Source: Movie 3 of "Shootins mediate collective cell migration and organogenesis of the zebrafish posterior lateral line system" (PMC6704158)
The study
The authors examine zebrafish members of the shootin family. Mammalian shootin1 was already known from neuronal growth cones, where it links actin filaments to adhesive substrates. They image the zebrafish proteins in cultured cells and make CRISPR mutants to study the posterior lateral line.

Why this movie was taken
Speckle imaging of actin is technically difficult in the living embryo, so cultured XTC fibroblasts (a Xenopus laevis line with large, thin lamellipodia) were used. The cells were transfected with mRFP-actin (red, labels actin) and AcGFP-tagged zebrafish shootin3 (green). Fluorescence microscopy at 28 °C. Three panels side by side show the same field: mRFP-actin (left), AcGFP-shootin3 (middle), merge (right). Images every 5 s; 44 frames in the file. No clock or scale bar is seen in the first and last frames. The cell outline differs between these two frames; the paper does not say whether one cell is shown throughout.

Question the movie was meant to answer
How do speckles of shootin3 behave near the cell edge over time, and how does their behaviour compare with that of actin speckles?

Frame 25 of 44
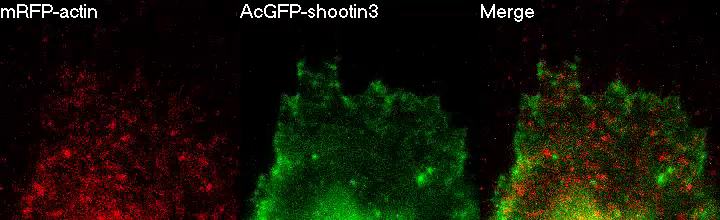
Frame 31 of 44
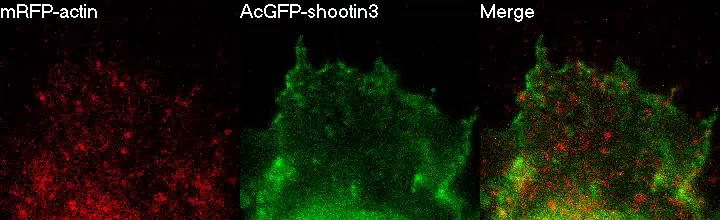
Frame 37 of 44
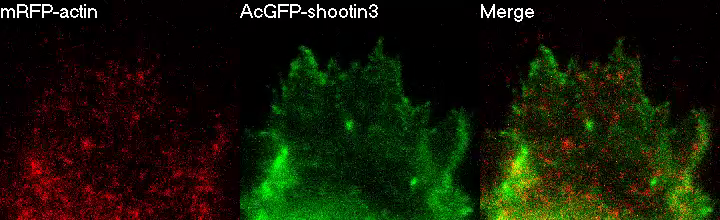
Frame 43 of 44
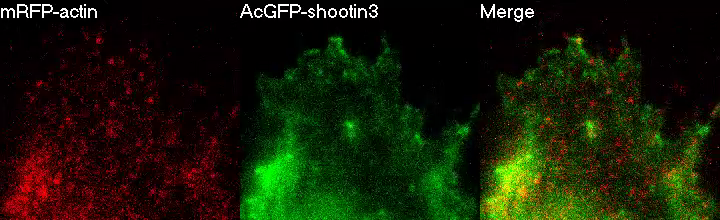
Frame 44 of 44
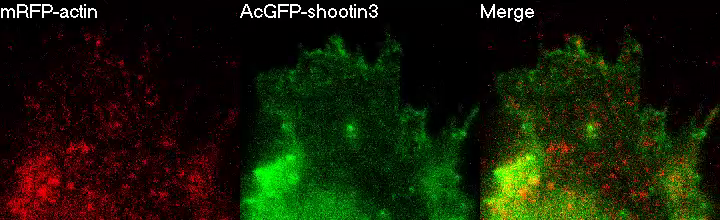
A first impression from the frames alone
A deep site emits shootin3 clusters one after another, with about 30-35 s between the two seen. Seen: the cluster brightens at frames 34-35, drifts inward and becomes diffuse by frames 39-41. A new compact spot appears at frame 42 on the outer side, near the first starting point, with the older haze trailing on the inner side. With frame 36 a repeat, the bright onsets are about 30-35 s apart. The flank pair at frames 25-32 also gained a cluster on its outer side. Inference: a small fixed site could load shootin3 onto passing actin, so the moving clusters would be the output and the site itself the adhesion-like element. This allows a stationary source without any stationary speckle. Two onsets do not establish a period; focus change or a vesicle could also contribute.

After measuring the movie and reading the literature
A shootin3 spot lights up twice in place
At one place in one cell, a shootin3 spot lit up, slid inward and blurred, and about 30 seconds later a second spot lit within a pixel of the same place; with one such pair, coincidence is not excluded.

The sighting is real, but it is one deep site with two onsets in one cell, and the test it needed most came out against it. Among 22 interior tracks, one pair started within 2.5-4 pixels of each other 3-10 frames apart; shuffled onset times give 0.7 (p about 0.6). A wider radius gave p 0.01 and 0.04 in two of 18 settings, with looser pairs included. The shootin1 and shootin2 movies, with matched thresholds, show such pairs too, none above chance. Coincidence is therefore a serious rival.

What is seen: near the middle of the sheet a shootin3 spot is faint in frames 33-34 and bright in frame 35, 14.7 robust SD above local background. It slides inward 4-5 pixels by frame 39, stalls and broadens. At frame 42 a compact spot appears within about one pixel of the first start and also slides inward, with haze on its inner side. Allowing for repeated frame 36, the interval is 30-35 s. Nearby actin moves about one pixel per frame at short lags, so a site carried by the network should have shifted about six pixels; that is an extrapolation.

Several measurements work against an emitter. The first spot keeps most of its integrated signal as it blurs (12.5k to about 10k), stalls rather than leaves, and its haze brightens together with the second spot. Actin is absent at frame 35, which argues against bleed-through, then stays at 3.2-4.5 SD in frames 40-44. Equally persistent actin patches occurred elsewhere in an earlier period, and actin did not rise after shootin3 onsets in general (23 onsets). The actin patch is suggestive, no more. Whole-field refocusing is unlikely; depth movement of this one structure is not excluded. A flank pair repeats within 2-4 pixels after 15-20 s, a looser match.

Untested: cause and mechanism. There is no adhesion, membrane or endocytic marker, no FRAP and no second shootin3 cell. The source paper's passages, Fig. 2, Fig. 6 and Fig. S1 do not report it. The nearest opened paper describes a slippery shootin1b-L1 clutch without stable adhesions; what is left as new is a single two-onset event.

My commitment: about 40% one persistent structure, 35% coincidence, 8% a fixed loading site. A longer, faster TIRF recording of several shootin3 cells would decide.

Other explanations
1) Chance coincidence of two unrelated clusters, about 35%. For: p 0.58-0.61 at 2.5-4 px, and p 0.11 in the first interior test. Against: p 0.01 at 6 px with threshold 25 and 0.04 deeper in, but these are two of 18 settings and include other, looser pairs; the haze links the two spots in time.
2) Endocytic or vesicular actin event, or a small dorsal fold moving in depth, about 20%; it could also be the persistent structure. For: actin rise after green, broadening with little loss of integrated signal. Against: no marker; actin did not rise after onsets in general (23 onsets, flat mean).
3) Whole-field focus change, about 5%. Against: edge-zone green contrast was 0.225 at frame 40, 0.192 at 41, 0.194 at 42, then fell, while the spot sharpened.
4) Bleed-through, splice or repeated frame: rejected. Green is bright without red at frame 35; repeats only at 12, 24, 36.
5) Delivery by flow from the edge: a faint outward streak in frames 33-38, but no incoming peak in frames 40-41; a faster arrival between 5 s frames is possible.

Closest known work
Nearest opened: PMC12533206 (passages): shootin1b and L1 speckles move retrogradely at the leading edge as a slippery adhesion-clutch without stable adhesions. Same family and assay; no place where clusters appear twice. What is left as new is one two-onset event of shootin3 deep in the sheet.
PMC6704158 (source, opened): same movie, retrograde speckles at actin speed.
PMC6080949 (opened, passages): shootin1a, L1-CAM and actin flow in growth cones; nothing on recurrent clusters.
PMC9217951 (opened, passages): actin assembles on one side of stalled clathrin sites; resembles the later actin, different proteins.
Abstracts in search only: PMC10733299 (talin mostly bound to actin or substrate, few to both), PMC5943408 (sequential recruitment over 60 s at endocytic sites), PMC4712783 (transient GRAF1 punctae at the leading edge).

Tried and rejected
Excess of same-place re-onsets: unmasked 14 against 8.65, p 0.026, discarded because it included cell-edge structures and, in Movies 1 and 2, panel labels; interior 3 against 1.36, p 0.11; 18 further settings, p 0.01 and 0.04 at 6 px in two, 0.10 or more in the rest for a fixed site. The strictest depth settings (30 px from the edge, high threshold) contain too few tracks and drop the target, so their zeros carry no weight. A drifting-site version gave no excess either. Actin following shootin3 onsets generally: not seen over 23 onsets. My first report called Movies 1 and 2 near-empty of pairs; matched thresholds show they are not. Whole-field focus and bleed-through: checks.

